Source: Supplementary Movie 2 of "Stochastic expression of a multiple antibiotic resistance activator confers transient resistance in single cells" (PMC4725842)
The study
The authors use single-cell time-lapse microscopy of genetically identical Escherichia coli to study MarA, a regulator that activates many antibiotic resistance genes, without adding any inducer of it, and its relation to antibiotic response.

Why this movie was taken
It follows individual cells exposed to an antibiotic. The strain is E. coli MG1655 with an intact chromosomal marRAB operon, carrying a plasmid in which a modified marRAB promoter (MarR binding sites inactivated, MarA site kept) drives degradation-tagged CFP. Cells were placed at t = 0 on an agarose pad containing 50 μg/ml carbenicillin, which inhibits cell-wall synthesis at a concentration described as lethal, and 10 μg/ml propidium iodide. Single panel: grey, cell image; cyan, CFP (reporter of MarA level); red, propidium iodide, which enters cells with a depolarized membrane and stains DNA, used as a death marker. 100× imaging at 32 °C, one frame every 10 min; printed clock 10 to 400 min. No scale bar.

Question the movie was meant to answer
What happens to individual cells during carbenicillin exposure, and is it related to their initial CFP level?

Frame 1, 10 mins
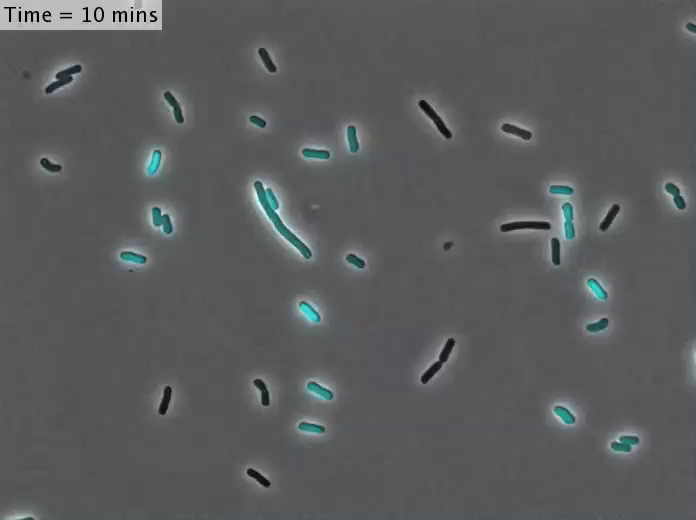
These genetically identical E. coli already differ in MarA activity before carbenicillin has visibly harmed them. MarA switches on genes such as those for the AcrAB-TolC efflux pump and the porin-lowering RNA micF, while MarR represses the operon that encodes both proteins. With no inducer present, random bursts of expression probably make MarA drift from cell to cell. The reporter promoter lacks working MarR sites, so its CFP follows MarA, and the degradation tag keeps the signal close to recent expression. Plasmid copy number, or the related activators SoxS and Rob, could add to the spread.

Carbenicillin blocks the transpeptidases that cross-link peptidoglycan. Growing cells keep cutting their wall to insert new material, so in other work they bulge or filament and then lyse under turgor. The experiment asks whether starting MarA level is related to when, or whether, each cell dies.

At 10 minutes the cells are still rod-shaped and mostly phase-dense, with no evident propidium iodide staining, so their envelopes still exclude the dye. CFP ranges from bright to nearly absent, even between close neighbours. Several cells are constricted at midcell, caught in division; one long filament with intermediate CFP probably formed before plating, since 10 minutes is too short to grow it.

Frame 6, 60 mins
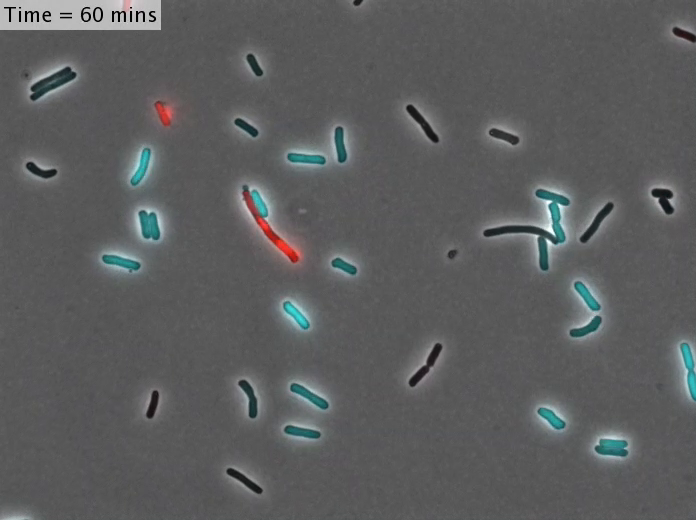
Carbenicillin is now killing cells one at a time, while many neighbours keep elongating. A dim, constricted cell took up propidium iodide by 20 minutes. The long filament was next, and in stages: a small protrusion appeared at one pole, its CFP faded over 20 to 40 minutes, and propidium iodide flooded in only by 60, staining its DNA in uneven segments. Its wall probably failed locally first, with CFP leaking out or being degraded without replacement, before the membrane admitted the dye. A non-growing cell at the top right edge follows a weaker version of this course, losing its CFP by 40 minutes and gaining only faint dye by 50.

Losing CFP does not by itself mark damage. A constricted pair near the right side also goes dark by 40 minutes, but it stays dense and unstained and folds into a V at its constriction, as daughters do when they part. Its promoter has probably gone quiet while the tagged CFP is degraded.

Most CFP-bright cells lengthened and remain unstained, as do some dark ones. Other dark cells barely grew. Slow wall growth could delay lysis, since β-lactams kill growing cells fastest. With so few deaths, neither low nor high MarA yet predicts survival.

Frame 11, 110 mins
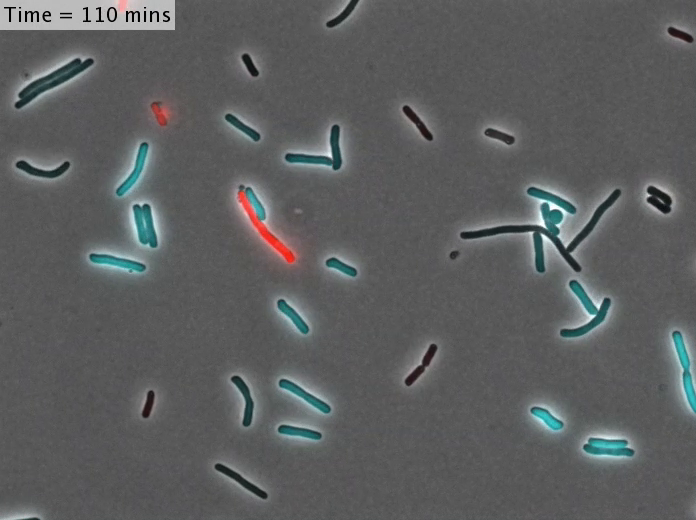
Most cells that still grow are filamenting: they lengthen without visibly dividing, so wall elongation continues while septation lags or is blocked, as expected if carbenicillin hits the division transpeptidase PBP3. MarA level does not set the pace: since 10 minutes, isolated dim cells have lengthened about 1.9 to 2.7 times and bright ones about 1.7 to 2.4 times, while several dark cells have not grown at all. Slow growth is therefore not a simple explanation for high CFP.

A CFP-bright, constricted cell in the right-hand cluster has ruptured its wall at the constriction. A nub appears there by 70 minutes and is a round ball by 90, while the rod beside it bends. In other work, β-lactams produce such protrusions where a wall defect lets membrane swell out under turgor before lysis (PMC8372035). Rod and bulge both keep CFP and exclude propidium iodide, so the membrane still holds, but a high MarA level did not prevent this wall failure.

No other cell becomes strongly stained; a few non-growing dark cells show slightly more dye. The daughters of the constricted pair at right now lie side by side, intact and unstained, still with almost no CFP.

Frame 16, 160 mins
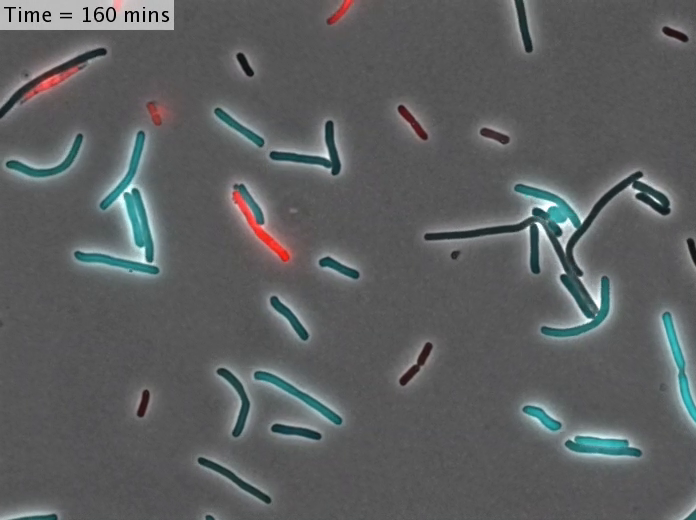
Two dim, growing cells die abruptly, both between 130 and 140 minutes. One at the top edge stains strongly with propidium iodide in a single frame step. The other, in the side-by-side pair at upper left, becomes a ragged, stained body, probably because its wall tore under turgor and let dye reach the DNA. Its similarly dim neighbour keeps lengthening unstained, though its CFP drops sharply in the same step, perhaps a brief leak. Low CFP alone does not set when a cell dies.

A non-growing dark cell near top centre instead stains gradually without changing shape, suggesting slow loss of membrane integrity rather than bursting.

The bright bulged cell is failing by another route. From 140 minutes its rod darkens and by 160 holds little CFP, while the bulge beside it stays bright, so protein has probably moved into the bulge or the rod has been cut off from it. Neither part admits dye yet.

No other CFP-bright cell shows damage, and several filament markedly. Their MarA activity is not fixed: the brightest cell near the centre has fallen to well under half its 10-minute CFP, whereas CFP rises in the curved cell at left and the lone lower-left filament as they elongate. Drifting expression fits both directions, though a response to carbenicillin stress is possible for the rises.

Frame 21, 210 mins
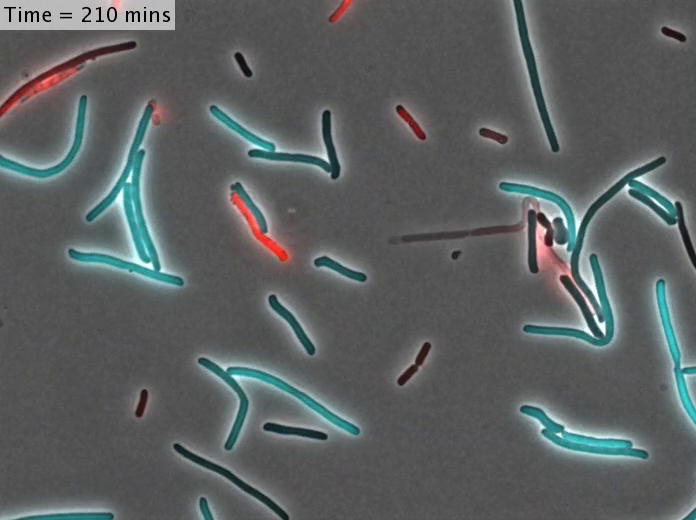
Two of the longest dim filaments die between 200 and 210 minutes, after lengthening through most of the interval. In the right-hand cluster, one grows until it buckles into a tight hairpin, then becomes a pale ghost. Propidium iodide spreads beyond its outline, so it probably burst and spilled DNA. At upper left, the survivor of the side-by-side pair, whose CFP had partly recovered since its partner tore, stains along its length but stays dense, suggesting membrane failure before major loss of contents.

Both deaths fit a wall weakened by continued growth, and perhaps low MarA protection. However, the dim curved filament beside the ghost and the rapidly lengthening top-edge filament survive, so neither low CFP nor length alone fixes death time.

A bright starter now dies too. The bulged cell's rod is dark by 180, its bulge loses most of its CFP between 180 and 210, and the rod takes up propidium iodide at 210, so this death runs through bulging, protein loss and dye entry over about 140 minutes. The growing bright filaments remain unstained, including the curved one beside it. High starting MarA is therefore not full protection.

CFP rises in the close pair at far right, which had been nearly dark, while the lone lower-left filament levels off at a low value. MarA activity keeps drifting, and starting level is an incomplete guide to current state.

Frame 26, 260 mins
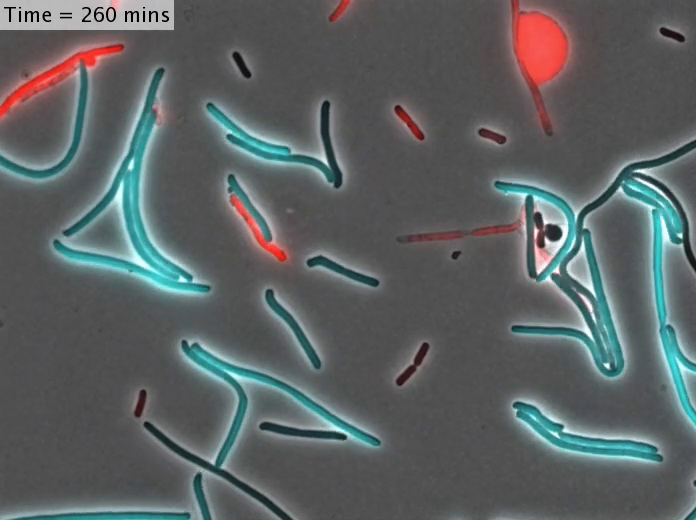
The long, dim filament at the top edge, which had survived so far, now dies in a readable sequence. By 220 minutes a round bulge balloons from its side, still holding CFP, so the wall has opened locally while membrane still encloses cytoplasm. By 230 the bulge is larger and pale and CFP is gone from both bulge and filament, so the proteins have probably leaked out. Propidium iodide floods both by 240, probably binding DNA extruded into the bulge. Bulging to staining takes about 20 minutes, so dye entry marks a late step.

The two filaments that died earlier stain more strongly by 220, with no further growth. The older bulge in the right-hand cluster, now empty of CFP, rounds up and darkens without clear staining while the rod that produced it stays stained, so its DNA probably stayed in the rod. The same kind of wall failure thus took over two hours to reach dye entry there, against 20 minutes at the top edge.

No growing bright filament dies, and most keep lengthening. The deaths among growing cells so far favour dim ones, with the bulged bright cell an exception, and the dim curved and lower-left filaments still elongate, so any MarA protection looks probabilistic.

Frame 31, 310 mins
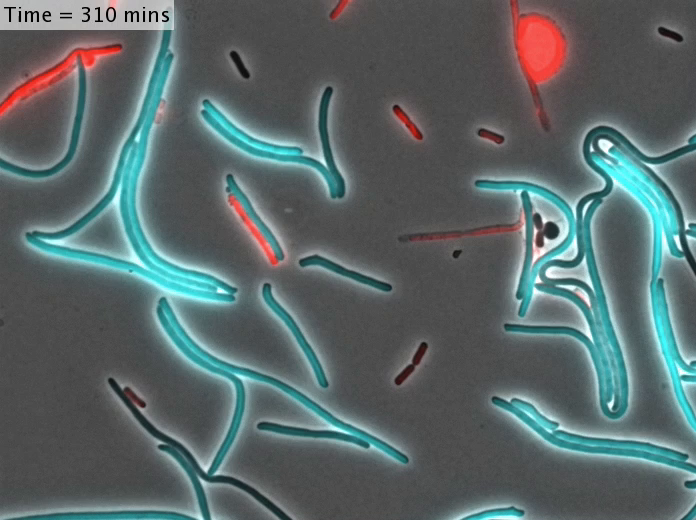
Killing pauses: no growing cell newly stains with propidium iodide, lyses or visibly bulges, while the survivors keep filamenting. The remaining cells may tolerate carbenicillin better, the drug may be losing potency in the pad, or deaths may simply be too few to show a trend.

The dim curved filament beside the ghost shows how much its wall withstands. With its length probably confined by neighbours, continued elongation buckles it into several tight bends by 290 to 310 minutes, yet it excludes dye. Length and bending are thus not enough to lyse this cell, although in other work on this strain the chance of lysis in carbenicillin climbs steeply with filament length (PMC10333910).

CFP rises in several growing cells, including the short filament at lower centre and the upright one at upper centre. Both began the movie fairly bright, faded to a low level and now recover to about twice that level, so MarA activity can dip and return without death. The rise is not general: the curved filament at left falls slightly over the same time. That unevenness suggests changing MarA activity, through drift or drug stress, rather than imaging alone. The lower-left filament stays steadily dim while pushing a dead cell aside, so a high reporter level is not essential for survival so far.

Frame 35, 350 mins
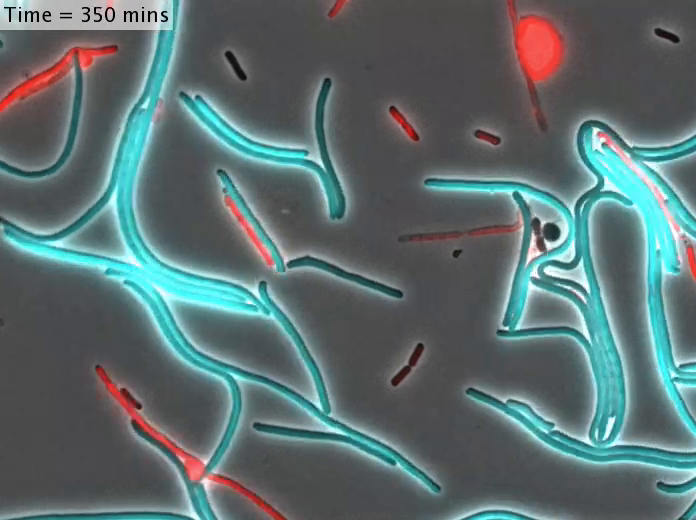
Killing resumes, and it again takes dim filaments, which weakens the idea that the carbenicillin had lost potency. The lower-left filament pushes its free pole outward until 330 minutes, then stops and draws back slightly, as expected if turgor is falling. By 340 its remaining dim CFP is lost as faint propidium iodide appears in its lower half, near the kink where it meets its neighbours. By 350 dye fills its whole length and a stained bulge sits at that kink, so the wall probably failed there, with bending a possible contributor.

A dark filament along the outer side of the far-right bright bundle had begun staining by 320 to 330, with no bulge visible.

The CFP-bearing cells touching both stay unstained and keep growing, so the deaths are cell-specific despite shared surroundings. This strengthens the link between low MarA activity and death, though cause is unproven. The lower-left filament began with almost no CFP and had held a low, steady level until the step in which it died, so in this cell starting and recent MarA point the same way and cannot be told apart.

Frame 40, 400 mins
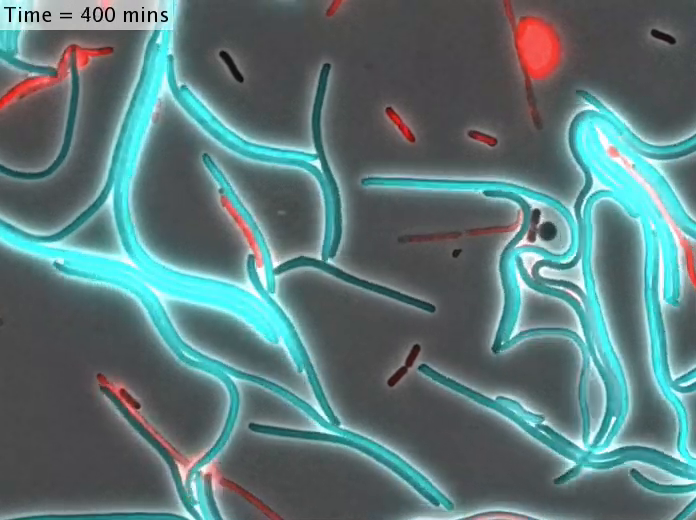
Most surviving filaments keep adding wall without visibly dividing as the movie ends, presumably still under turgor after nearly seven hours in carbenicillin. Several lengthen at their free poles, and one peels out of the right-hand bundle and pushes its pole past its neighbour. At upper left, a live filament pushes into a stained corpse and bends it, since a dead cell lacks turgor to resist.

The lower-left filament's stained bulge collapses by 360 minutes and its propidium iodide fades, so its DNA is probably dispersing. The top-edge cell's bulge stays round and stained, so lysis can end in different ways. The dead filament at far right now shows a stained knob at one end.

A bright filament is apparently dying as the movie ends. The one arching in from the bottom edge carries strong CFP until about 380 minutes, loses it by 400 and turns faintly propidium iodide-positive. Protein loss and dye entry fall within about 20 minutes, and high recent MarA did not prevent them, though most of the cell lies outside the field.

All growing survivors carry CFP, some only dimly, which still supports MarA-linked protection as a shift in odds. One dark, non-growing cell near top centre remains unstained, and another at top right stays only faintly stained; they may be dormant or dead, and regrowth was not tested.

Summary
Genetically identical E. coli entered carbenicillin with very different MarA reporter levels (10 minutes). Carbenicillin blocks peptidoglycan cross-linking, so a growing cell must keep enlarging a weakened wall against turgor. Most growing cells became filaments by 110 minutes, lengthening without visibly dividing, probably because the division transpeptidase was inhibited.

Death came cell by cell. A constricted cell stained with propidium iodide by 20 minutes and a long filament by 60. Two dim growing cells followed at 130–140, two long dim filaments at 200–210, the top-edge filament through a bulge at 220–240, and dark filaments from about 320 to 350. A bright, constricted cell bulged from 70 minutes, lost its CFP over 140–210 and stained at 210, and a bright bottom-edge filament lost CFP and began staining by 400. Several dark, non-growing cells stained slowly without bursting.

Most survivors were still filamenting at 400 minutes, many with raised CFP. MarA can raise efflux and lower porin levels, and it represses a wall-cutting endopeptidase gene, pbpG (PMC12052159), so it could reduce drug entry or wall damage, but the movie does not show the mechanism.

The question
Partly answered. Carbenicillin turns growing cells into filaments, and some lyse or admit propidium iodide at widely different times. Among cells followed from 10 minutes, five of nine dim growers died, against two of about 22 with intermediate or high CFP, so higher starting CFP goes with better survival. The relation is probabilistic. The early filament had intermediate CFP (10–60), a bright cell bulged and died (70–210), and a bright late entrant failed at 400. Several dim starters survived and gained CFP, and some bright starters faded to low CFP and recovered (compare 10, 260 and 310). The lower-left filament stayed dim until it died (340–350). Few deaths, neighbours entering the field and non-growing dark cells limit the comparison, and correlation cannot show that MarA protects.

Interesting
First, CFP rises in many survivors, including cells nearly dark at 10 minutes (compare 10, 210 and 400). I am confident of rises in isolated filaments, but crowding and the growing background glow exaggerate them in bundles. In the paper's drug-free movie (Supplementary Movie 1) CFP also rises from near zero, so a rise need not mean drug stress; its display scale may differ, so it cannot exclude an added drug effect. A constitutive second reporter and a marA deletion, with and without drug, would separate these.

Second, dark, non-growing cells differ: several stain gradually, one at top right stays only faintly stained, and one near top centre is unstained at 400. The last could be a dormant persister or a dead cell with an intact membrane; I cannot tell. Removing the drug and watching for regrowth, with a membrane-potential dye, would test this.

Third, wall failure, protein loss and dye entry can be separate steps. The early filament faded before staining, the top-edge cell went from bulge to dye in about 20 minutes (220–240), and the bright constricted cell took about 140 (70–210). Death may therefore begin before propidium iodide reports it. Yet one pair lost CFP by 40 minutes, stayed intact and regained it, so fading alone is not death. I am fairly sure of the order in these cells; faster imaging with wall and membrane labels would test its generality.

